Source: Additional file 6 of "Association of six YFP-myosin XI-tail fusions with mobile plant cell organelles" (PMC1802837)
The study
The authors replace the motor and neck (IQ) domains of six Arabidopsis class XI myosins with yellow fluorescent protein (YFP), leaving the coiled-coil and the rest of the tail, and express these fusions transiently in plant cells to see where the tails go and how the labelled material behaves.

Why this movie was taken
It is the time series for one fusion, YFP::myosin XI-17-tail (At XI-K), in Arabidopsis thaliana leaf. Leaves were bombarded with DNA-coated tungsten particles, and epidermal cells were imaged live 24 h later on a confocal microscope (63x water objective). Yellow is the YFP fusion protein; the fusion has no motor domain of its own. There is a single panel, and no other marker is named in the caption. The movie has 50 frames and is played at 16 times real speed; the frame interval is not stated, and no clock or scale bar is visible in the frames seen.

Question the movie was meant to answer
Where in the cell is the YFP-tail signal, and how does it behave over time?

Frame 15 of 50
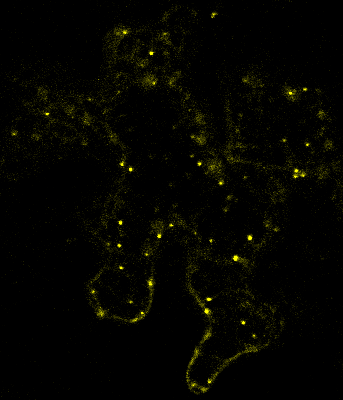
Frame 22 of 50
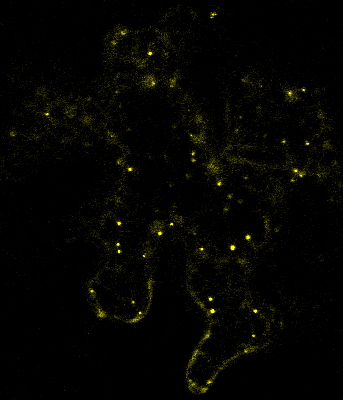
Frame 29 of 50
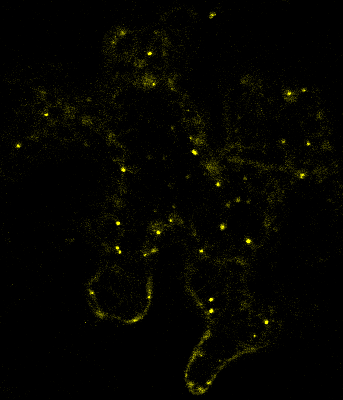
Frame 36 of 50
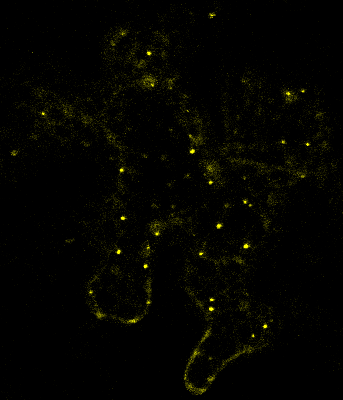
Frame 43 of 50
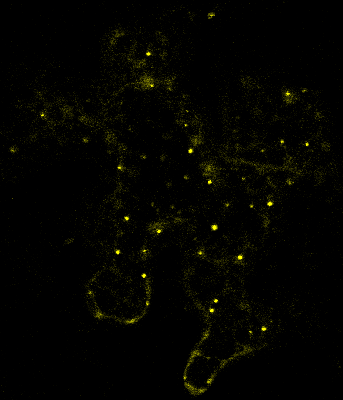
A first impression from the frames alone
One faint band receives or releases at least three tail-bearing puncta, like a shared stopping site. Seen: the brightest punctum sits beside the band until about frame 17 and has left by frame 22. Over about the same frames a dimmer punctum from the cell body moves to the band's opposite end and stays there to frame 50. At frames 37-38 the former neighbour of the brightest jumps to nearly the spot the brightest vacated and stays. By frame 50 the brightest, after a loop through the cell body, is heading toward the occupied inner end. Inference: the band may be a cytoplasmic strand, actin crossing or organelle-bound site that captures cargo. Chance, or a strand that simply gathers whatever enters the thicker cytoplasm, remains possible. The notes mention two stalls here, but not the third punctum or the return of the first.

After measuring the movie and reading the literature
Moving dots pause along ordinary cytoplasm strands
In one leaf cell, three glowing dots really do park on or leave one faint strand, but at three different spots, and across the whole cell dots return to places others have left no more often than chance predicts.

No marker for actin, ER, microtubules or plastids exists in this single-channel movie, so the proposed cause, a capture structure, cannot be tested. What can be tested is whether resting places are shared more than chance predicts. In this one cell they are not.

The events are real. After drift correction the brightest dot sits on the band in frames 1-17, leaves at 18 and loops through the cell body, ending 12 px from the dot at the inner end. A dimmer dot moves in at frames 18-22 and parks there. The neighbour steps onto the outer end at frame 38 and stays.

But three dots used three places. The neighbour parks 7 px from the vacated spot, on a bulge already present, while a dot is about 5.5 px wide; the inner dot is about 33 px away. The brightest dot has not returned to the band. Averaging with dots masked reveals a faint polygonal mesh over much of the cell, of which the band is one edge. Whether it is plain cytoplasm or ER is inference.

Dots rest in about 93% of frames, mostly on the mesh (local rank 0.86, random 0.50). Moving dots lie on it too (0.71); within tracks, resting points rank higher in only 15 of 23, p=0.19. Reuse of a vacated place was 5 pairs within 4 px against 5.0 by local chance, and 11 within 8 px against 13.5. For the 31 moving tracks it was 1 against 1.2 and 2 against 4.7; adding the neighbour's missed visit makes 3. Under a cytoplasm-weighted null, six planted revisits were detected in 91% of trials at 4 px but three in only 46%, so a few real shared sites could be missed. Among same-size ridge windows, 11-22% are as busy as the band.

Evidence against this reading: the band is busier than the mean ridge window (3 dots against 1.2), and two of five other movies show some excess reuse (S4 at 4 px, p=0.04; S7 at 8 px, p=0.01), each at one distance only, in different fusions; three show none.

The source paper reports motile vesicles and average tracks, not stopping sites. The nearest paper opened, a review, describes plant organelles stopping and restarting along ER and microtubules; XI-K tail's diffuse plus punctate pattern and its effect on ER are also published. What remains new is one more example, with no established shared stop.

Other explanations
1. Specific capture site at this band (actin crossing, ER junction, microtubule or plastid contact): about 7%. For: 3 of 3 puncta near it stopped on or left it; B stopped on an existing bulge. Against: three distinct positions; whole-cell reuse at chance; 11-22% of ridge windows as busy. Untestable here without markers.
2. Weak retention all along the mesh, not special to the band: about 10%. For: rests 0.86 vs moving 0.71; excess reuse in S4 and S7. Against: the paired test within tracks is not significant (15 of 23, p=0.19), and reuse in this movie is at chance. It would fit published pausing at ER or microtubules.
3. Artefact (drift, focus, identity swap) making the events: under 3%. Residual drift is about 0.3 px and frames show each dot continuously.
4. Puncta feed tail protein into the band: no support. The band brightens after A leaves, but the control area below it also brightens.

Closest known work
Nearest: PMC3402901 (opened), a review citing stop-and-go Golgi (Nebenführ 1999), the stop likely a pause along the ER, and pausing of RNA granules, Golgi, peroxisomes and mitochondria at microtubules (Hamada 2012). Same: organelles stop and restart at cell structures. Left as new: only that XI-K-tail puncta in one Arabidopsis cell do likewise; no shared stop is established.
PMC59480 (Nebenführ 1999): tried, not in the open collection.
PMC4033215 (opened): motorless tails, punctate or diffuse in tobacco; XI-K tail increases persistent ER; possible anchor sites. Differs: ER marker, no punctum dwell.
PMC3432474 (opened): XI-K:YFP on motile vesicles along F-actin, partly ER-aligned in leaves. Differs: full-length motor.
PMC8514473 (opened): XI-K tail cytosolic, occasionally on unidentified puncta; moves to Golgi with MRF7. Differs: no shared stops.
PMC7322076 (abstract only): Golgi capture and release of ER exit sites; a different process.

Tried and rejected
First reuse count: 8 pairs at 4 px, p=0.05 against weighted cytoplasm; it included the same dot renamed between consecutive tracks. With a gap over 3 frames it is 5.
Jitter null gave 2.4 at 4 px, p<0.01, but kept those renamed pairs and moves sites off cytoplasm.
Uniform-cell null gives 1.7 at 4 px, so observed 5 is higher; this shows only that rests prefer cytoplasm.
Large reuse excess in other movies included clock digits in S2, S3, S4, S7; redone. Unweighted vacated-site counts had no null and are superseded by a check.
Moving points were first taken as midpoints (0.73); with detected points 0.71.
The local null failed in a check because of dots outside the cell mask; rerun in a check.
Timing: no clock here. S4, also 16x, has 1.63 s per frame; about 1.6 s is a guess.

